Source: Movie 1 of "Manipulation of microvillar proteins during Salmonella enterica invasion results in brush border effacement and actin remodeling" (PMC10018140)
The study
The authors infect polarized epithelial cell layers with Salmonella enterica serovar Typhimurium, wild type or lacking effector proteins that the bacterium injects through its SPI1 type III secretion system, and follow host actin and the microvilli of the apical brush border.

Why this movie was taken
Fixed samples show only end points, so living cells were filmed from just after bacteria were added. MDCK cells express Lifeact-eGFP (green, labels F-actin, including that in microvilli); bacteria are red. Spinning disc microscopy, maximum intensity projections. Four panels: top left "WT, futile" (wild type, event without bacterial entry); top right "WT, invasive" (wild type, event with entry); bottom left ΔsopE (lacks the effector SopE); bottom right Δ5 +[sopE] (lacks SipA, SopA, SopB, SopE and SopE2, with sopE restored on a plasmid). Clock h:min:sec.ms, about 60 min. Panels appear to end at different times; only the bottom left remains in the last frame. Scale bars 5 µm according to the caption.

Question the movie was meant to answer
What happens to host F-actin, where and when, after contact with each strain, and do the panels differ?

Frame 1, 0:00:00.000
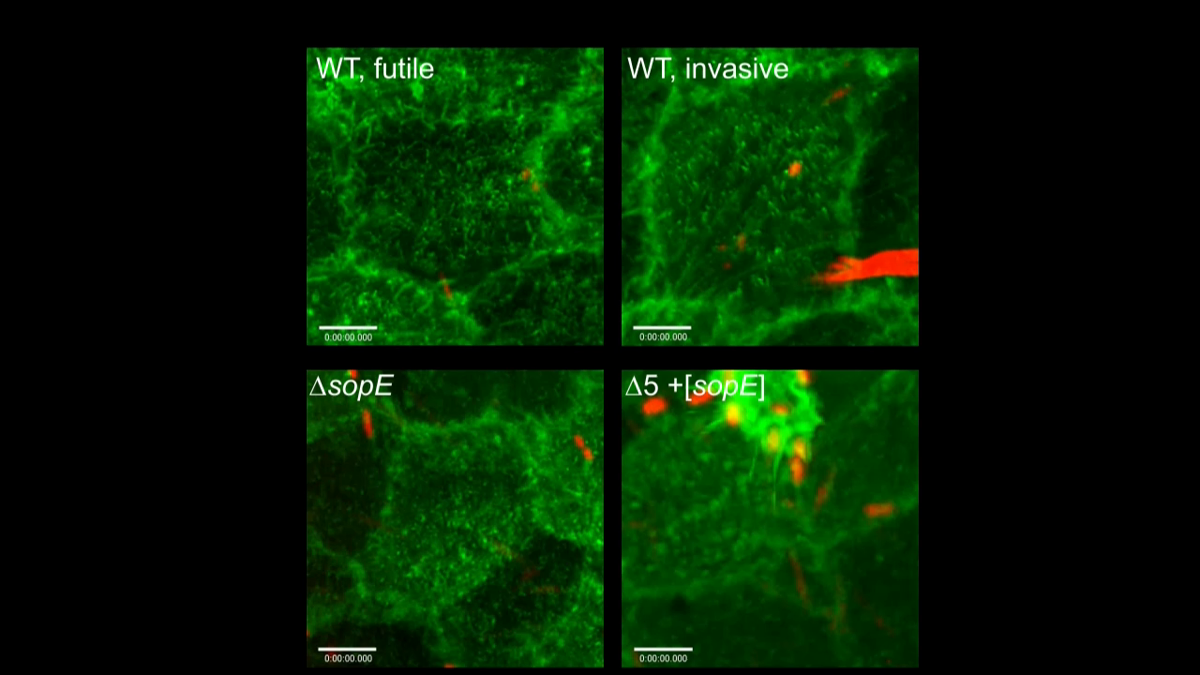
MDCK cells form a sealed epithelium whose apical surface carries microvilli, each supported by a bundle of parallel actin filaments, while an actin belt lines the cell junctions. Lifeact reports both here: fine puncta and short rods, probably microvilli seen end-on or tilted, cover the cells in the two wild-type panels and ΔsopE, with denser F-actin along their borders.

Salmonella breaches this surface by injecting effectors. From other work, SopE activates Rac1 and Cdc42, which drive branched actin assembly and ruffles that engulf bacteria; SopE2 acts similarly, SipA binds and stabilizes actin, and SopB and SopA modify host phosphoinositides and proteins. The movie therefore asks whether brush-border actin is remodelled without SopE, and what SopE does without the other four.

In those three panels, bacteria lie on or near cells with no clear ruffles, so these serve as baselines. The thick bacterial mass in the invasive panel is far wider than one rod, perhaps a clump. The Δ5 +[sopE] cell is already responding: intense F-actin sheets surround several bacteria and thin spikes radiate outward, consistent with SopE-driven Rac1/Cdc42 activity. Its surrounding surface shows few distinct microvilli, but without an earlier frame, loss cannot be inferred.

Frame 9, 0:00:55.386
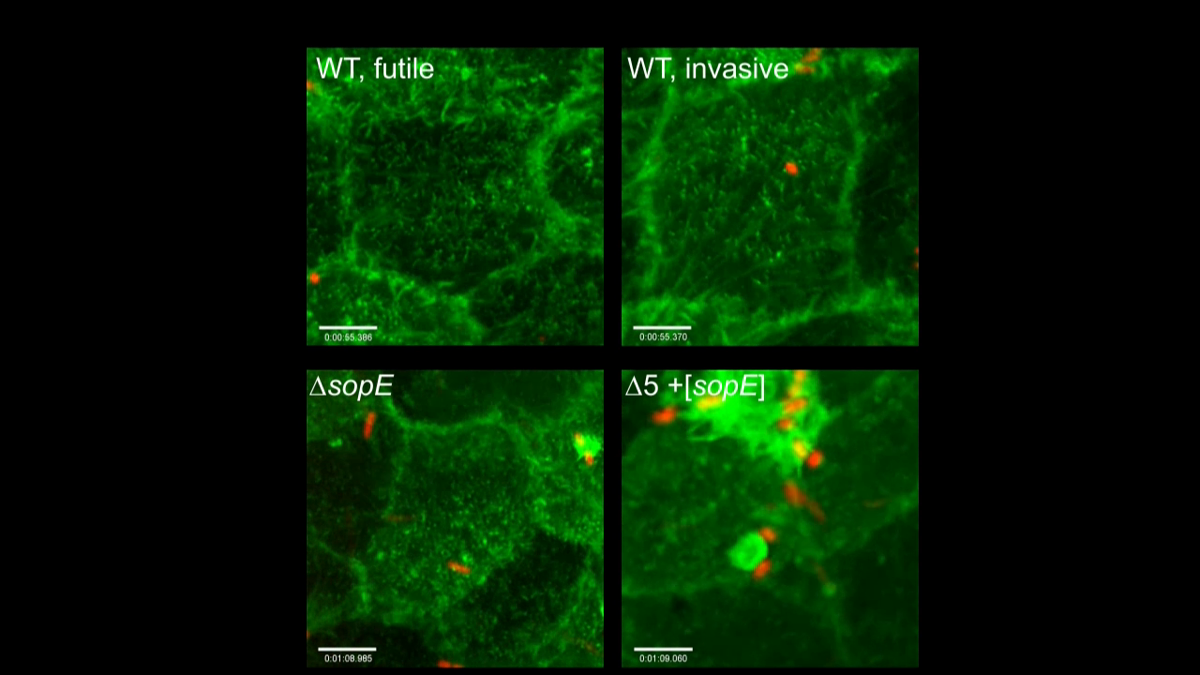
SopE, without the other four effectors, can switch on host actin assembly within tens of seconds. In Δ5 +[sopE], bacteria settle on a quiet patch of apical surface by 17 s, and a small F-actin spot already sits at the end of one of them. It becomes a rounded patch by 35 s and a ruffle about 3 µm wide by 69 s. Such speed suggests that injected SopE activates Rac1/Cdc42 and, probably through WAVE and Arp2/3, drives local branching from existing actin monomers. The older ruffle keeps remodelling: its long spikes are gone by 17 s, while its sheets persist.

SopE is not essential for a response: beside the paired ΔsopE bacteria, F-actin appears by 23 s and brightens by 69 s, perhaps through SopE2. Another ΔsopE bacterium, in place since 23 s, triggers nothing obvious, so contact alone is insufficient.

Both wild-type panels retain their microvilli; in the invasive one, a bacterium in place since the first frame recruits no clear F-actin by 55 s. The large bacterial mass there was transient, gone by 28 s.

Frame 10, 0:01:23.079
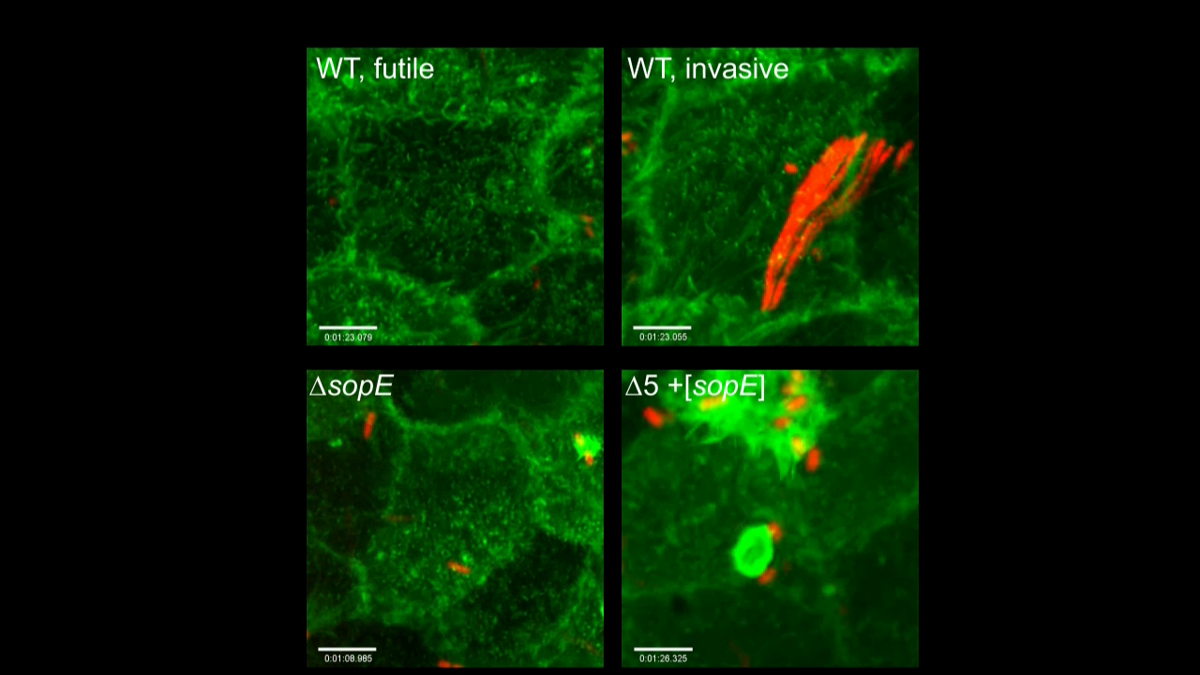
The SopE-driven ruffle is still growing. In Δ5 +[sopE], between 69 and 86 s, it lengthens from about 3 to 4.5 µm while barely widening, and a bright rim now surrounds a dimmer centre. SopE probably keeps Rac1/Cdc42 active along the rim, so branched actin pushes the membrane up as a cup-like wall. The two bacteria stay at its edge, not clearly enclosed, so entry cannot be inferred. The older ruffle keeps its dense F-actin and associated bacteria.

In the wild-type invasive panel, one bacterium has held its place on the apical surface from the first frame to 83 s, with microvilli still around it and no clear F-actin accumulation. Docking thus precedes any visible response here by at least 83 s. The striated bacterial band, about 17 µm long, probably records bacteria moving during the z-stack, which also better explains the earlier "clump".

In the futile panel, bacteria come and go without altering the brush border. ΔsopE shows the same time point as before, so it adds nothing.

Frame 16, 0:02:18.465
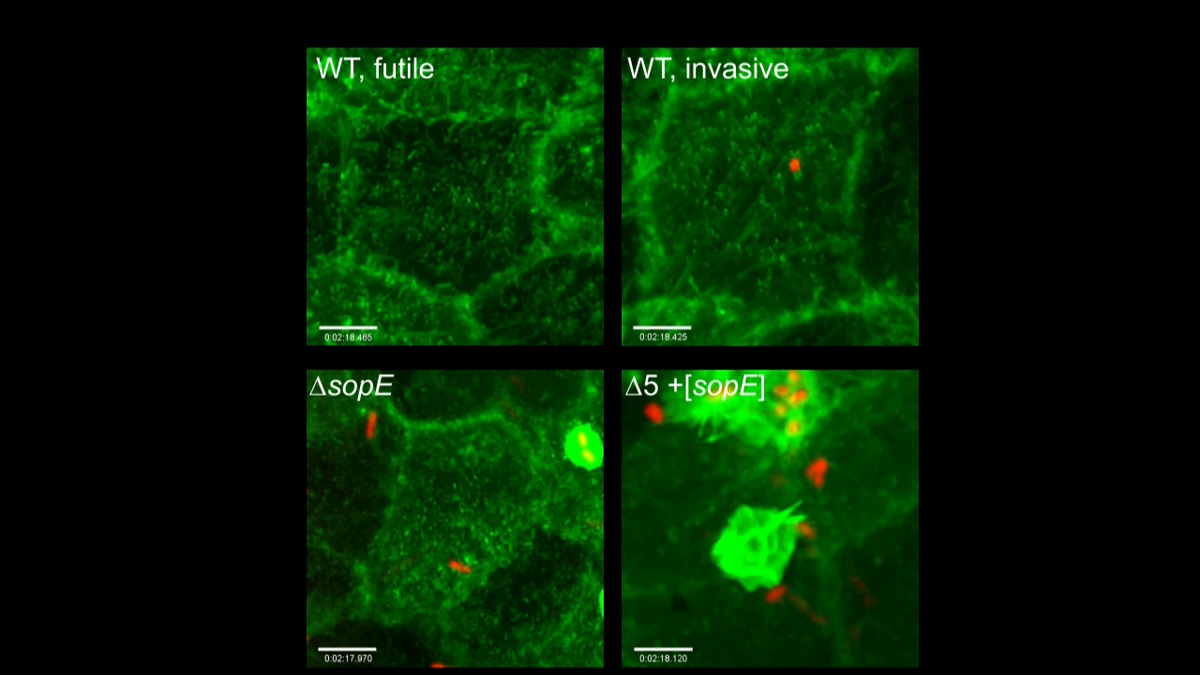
The SopE-driven ruffle has switched from a simple cup to a spreading, folded structure. In Δ5 +[sopE] it widens gradually through 121 s, then splays to about 7 µm across by 138 s, with inner walls and spikes, some pointing at a bacterium on its margin. Continued Rac1/Cdc42 activity probably seeds new branched sheets as older ones fold inward, while bundled filaments form the spikes. Both neighbouring bacteria still appear outside.

In ΔsopE, the patch beside the paired bacteria has become a compact, rounded F-actin dome 3 to 4 µm wide by 115 s, with both bacteria overlapping it. They may be enclosed, but a projection cannot prove entry. SopE2 and SipA could explain this tighter form. Another F-actin focus appears at the field edge, while two docked bacteria remain without a clear response.

The wild-type invasive bacterium stays docked; a faint F-actin spot beside it at 138 s may be a first response or just a microvillus. The futile panel's brush border is unchanged.

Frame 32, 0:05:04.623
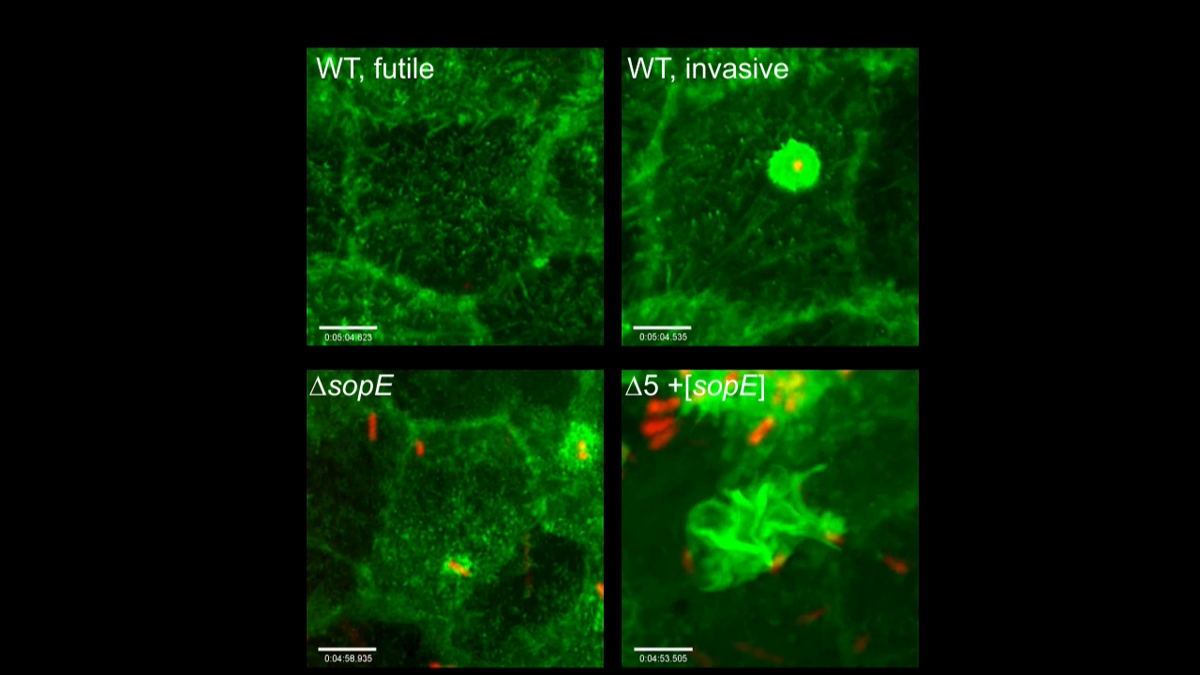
Wild-type Salmonella has now triggered a focused host response after a long lag. The invasive bacterium, docked since filming began, recruits no clear F-actin through 4:09, then carries a small patch by 4:37 and sits within a round, compact dome about 4.5 µm wide by 5:05. Effector delivery or build-up to a threshold probably limits timing, while actin assembly is fast. Other bacteria brush past it at 4:09, so extra effector from them is possible. The faint spot at 138 s was probably a microvillus. Microvilli persist across the rest of that cell, so remodelling is local.

In ΔsopE, the first dome stays bright through 4:12, then dims by 4:59 to a speckled halo still brighter than the surface was before, its bacteria in place. Actin assembly there has probably slowed, perhaps through SptP, an injected protein known to inactivate Rac1/Cdc42. A previously silent docked bacterium gains F-actin from about 3:50.

In Δ5 +[sopE], the ruffle instead spreads to about 13 µm, thinning into folded sheets whose margins overlap bacteria, which may be trapped. The futile panel's brush border remains unchanged.

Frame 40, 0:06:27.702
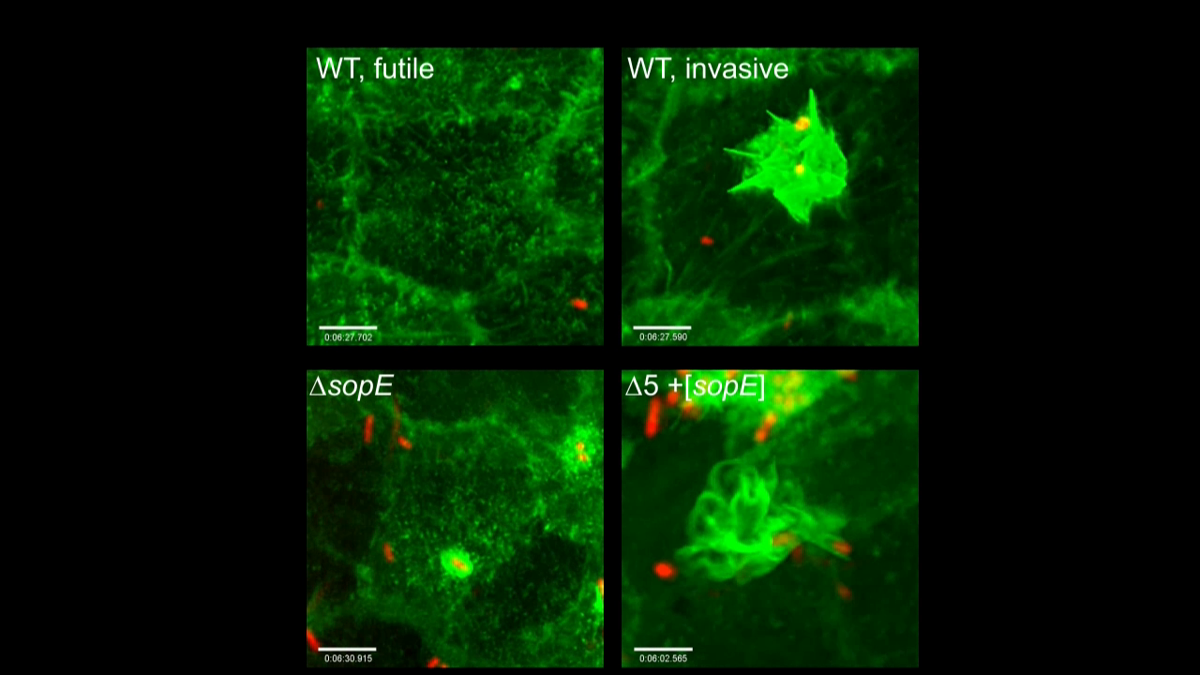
The wild-type response has turned from a compact dome into an expanding ruffle, while the same cell is losing its brush border. In the invasive panel, Lifeact-labelled F-actin spreads steadily from 4.5 to about 9 µm between 5:05 and 6:28, sprouting spikes by 5:32 and folded sheets by 6:00. Sustained Rac1/Cdc42 signalling, probably driven by SopE and SopE2, fits this. Microvillar puncta away from the ruffle begin to thin by 5:32 and fall from about 0.6 to 0.2 per µm² by 6:28, so the response is no longer local. Diffuse Lifeact there drops too, as if the ruffle draws actin (or probe) from the whole cell; effector signalling may also dismantle microvillar bundles. Another bacterium touches the ruffle edge at 6:28, too late to judge capture, and one more comes to rest on bare surface nearby.

The later-responding ΔsopE bacterium gains a compact F-actin dome, about 3 µm across, but surrounding microvilli persist, as they do in the futile panel. The Δ5 +[sopE] ruffle curls into dimmer loops, suggesting turnover rather than continued spreading.

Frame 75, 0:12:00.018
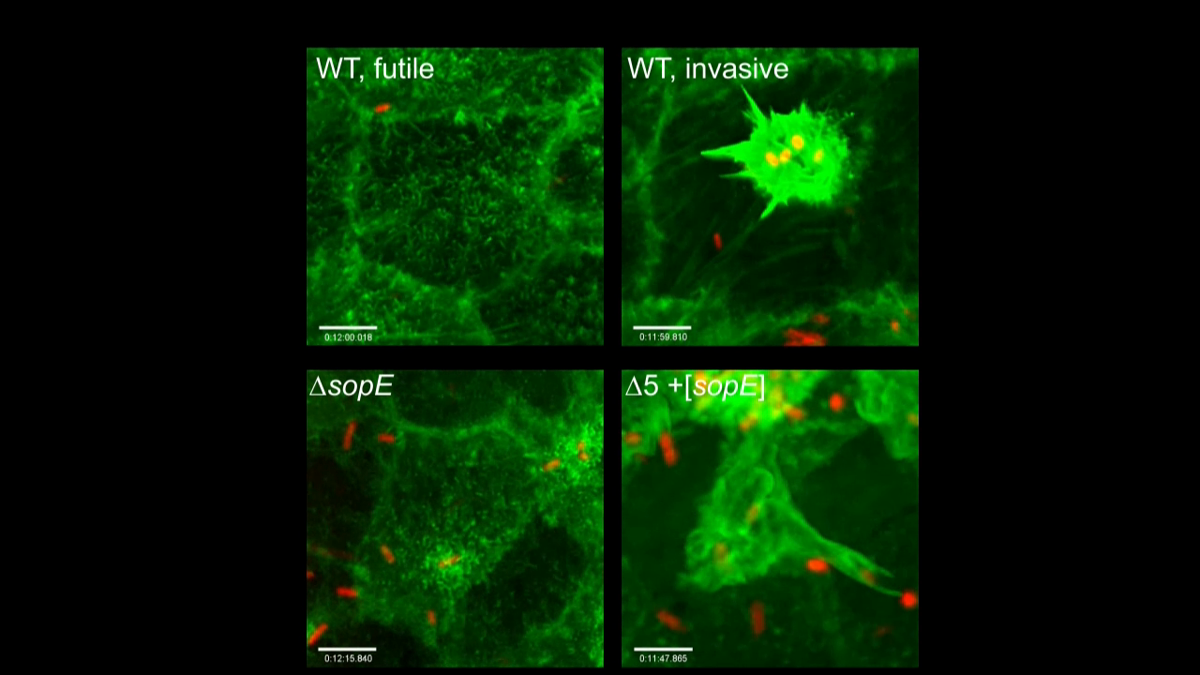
The wild-type ruffle has passed from expansion to compaction while gathering more bacteria. In the invasive panel it peaks at about 12 µm near 8:18, then contracts by 11:04 to a dense, spiky mass of 8 to 10 µm. Bacteria meet its margin at 9:14 and 10:09, and four lie within its outline by 11:04. Swimming bacteria probably become trapped in folds raised by the first one, though a projection cannot show whether they are internalized. Yet a bacterium docked on the open surface since 6:28 raises no F-actin of its own, even when a ruffle spike touches it at 9:41. The cell's microvilli stay absent, exposing long actin cables that are probably basal stress fibres, while the neighbouring cell keeps dense F-actin; this favours real brush-border loss over a focal shift.

In ΔsopE, the second dome fades by 9:12 into a halo of microvillus-like puncta around a bacterium still in place, repeating the first dome's course. The cell's microvilli survive.

In Δ5 +[sopE], loops loosen into a dimmer meshwork with a long F-actin extension carrying bacteria near its tip, and another ruffle appears nearby by 7:46. The futile panel's brush border withstands repeated bacterial visits.

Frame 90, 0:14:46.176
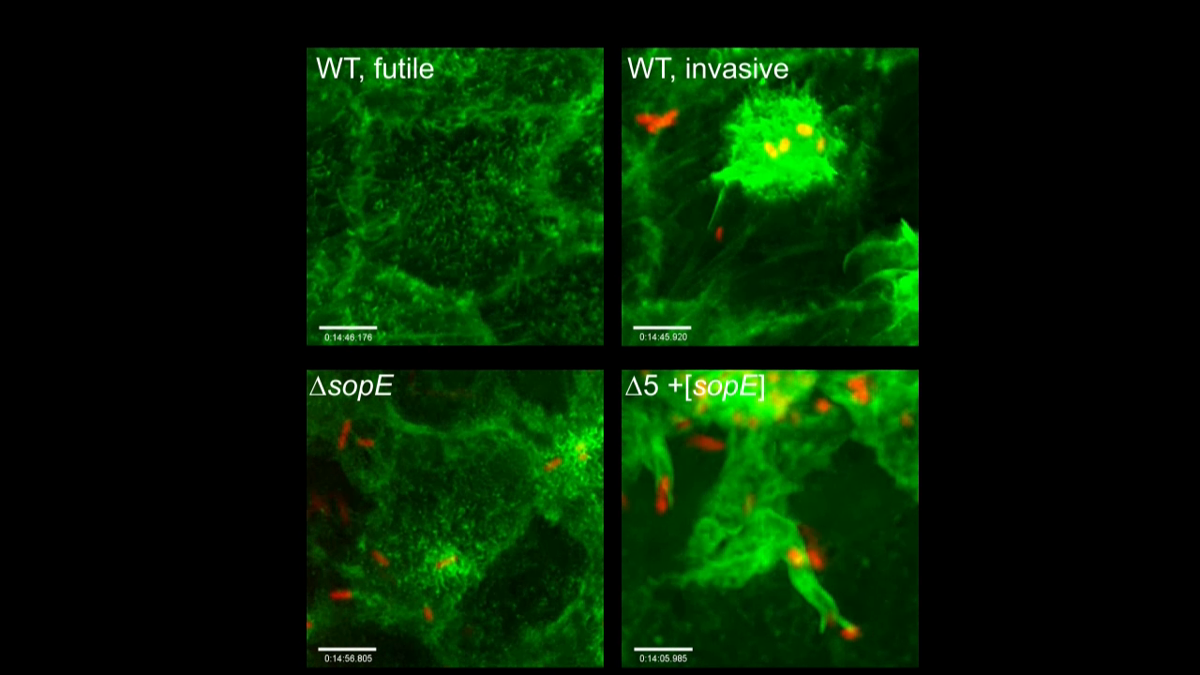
Wild-type Salmonella keeps the first ruffle dense while its long protrusions shrink back. In the invasive panel, the F-actin mass stays about 9 to 10 µm wide, but its long spikes shorten by 14:46 to a bristly fringe with one thin spike left. Four bacteria hold the same arrangement, consistent with trapping or uptake, while others touch its margin around 12:27 to 13:23 and are gone by 14:46, so ruffle contact does not guarantee capture. A separate ruffle at the field edge grows from 12:55 into curved sheets. One docked bacterium gains no F-actin of its own, even on the remodelled cell.

In ΔsopE, a striated F-actin patch appears beside docked bacteria by 13:47 and dims to a mesh by 14:57, again brief and local.

In Δ5 +[sopE], the extension swings with bacteria at its tip, and another bacteria-tipped extension forms; SopE-driven sheets remain mobile without clear compaction. The futile brush border persists.

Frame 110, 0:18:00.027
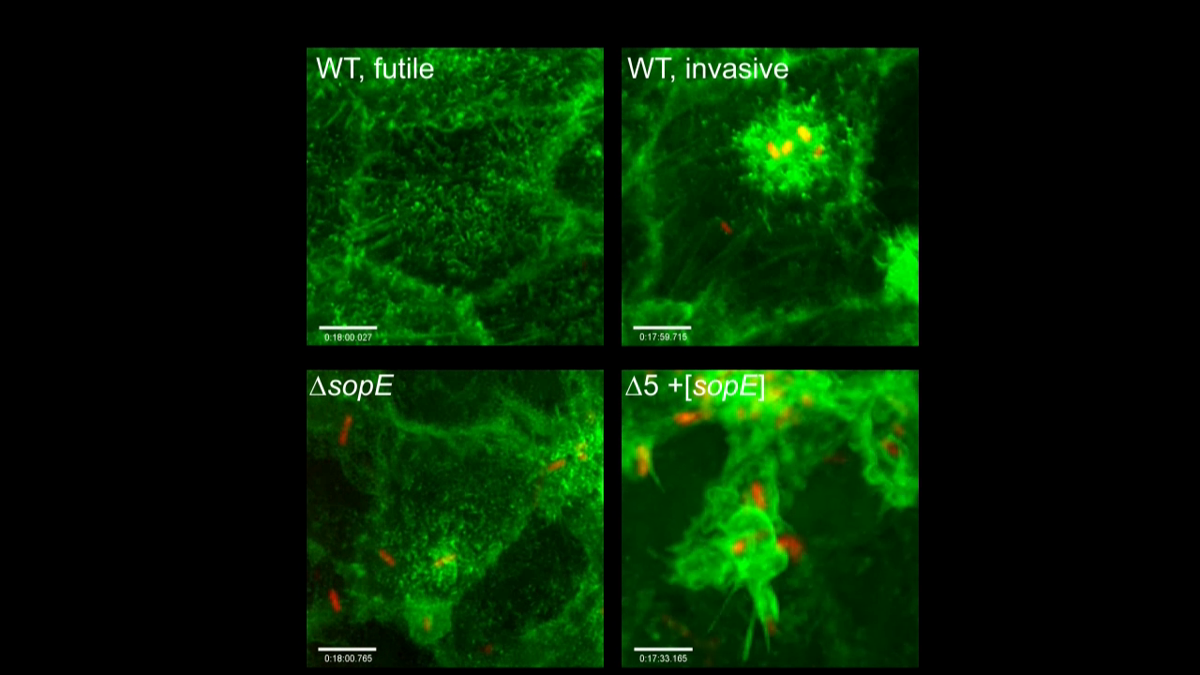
The wild-type ruffle is now being dismantled around its bacteria. In the invasive panel, the last long spike is gone by 15:41, the mass rounds up by 16:37, and from 17:32 it dims and breaks into puncta, leaving a speckled patch about 8 µm wide. The four bacteria keep their places, as expected if they are held or internalized; Rac1/Cdc42 signalling has probably fallen, perhaps through SptP. Short F-actin rods emerge around the patch, possibly regrowing microvilli or ruffle remnants. The neighbouring ruffle repeats the sequence, its sheets curling into a cup by 16:09 and a bristly dome by 18:00.

In ΔsopE, a bacterium present near the cell's boundary since about 7:16 gains a thin F-actin arc at 16:28 and a smooth patch by 17:14, about 4 µm wide by 17:38, again local after a lag of roughly nine minutes.

In Δ5 +[sopE], the long extension shortens and folds into a rounded, brighter ruffle around bacteria, so SopE-driven sheets can compact too. The futile panel keeps its microvilli.

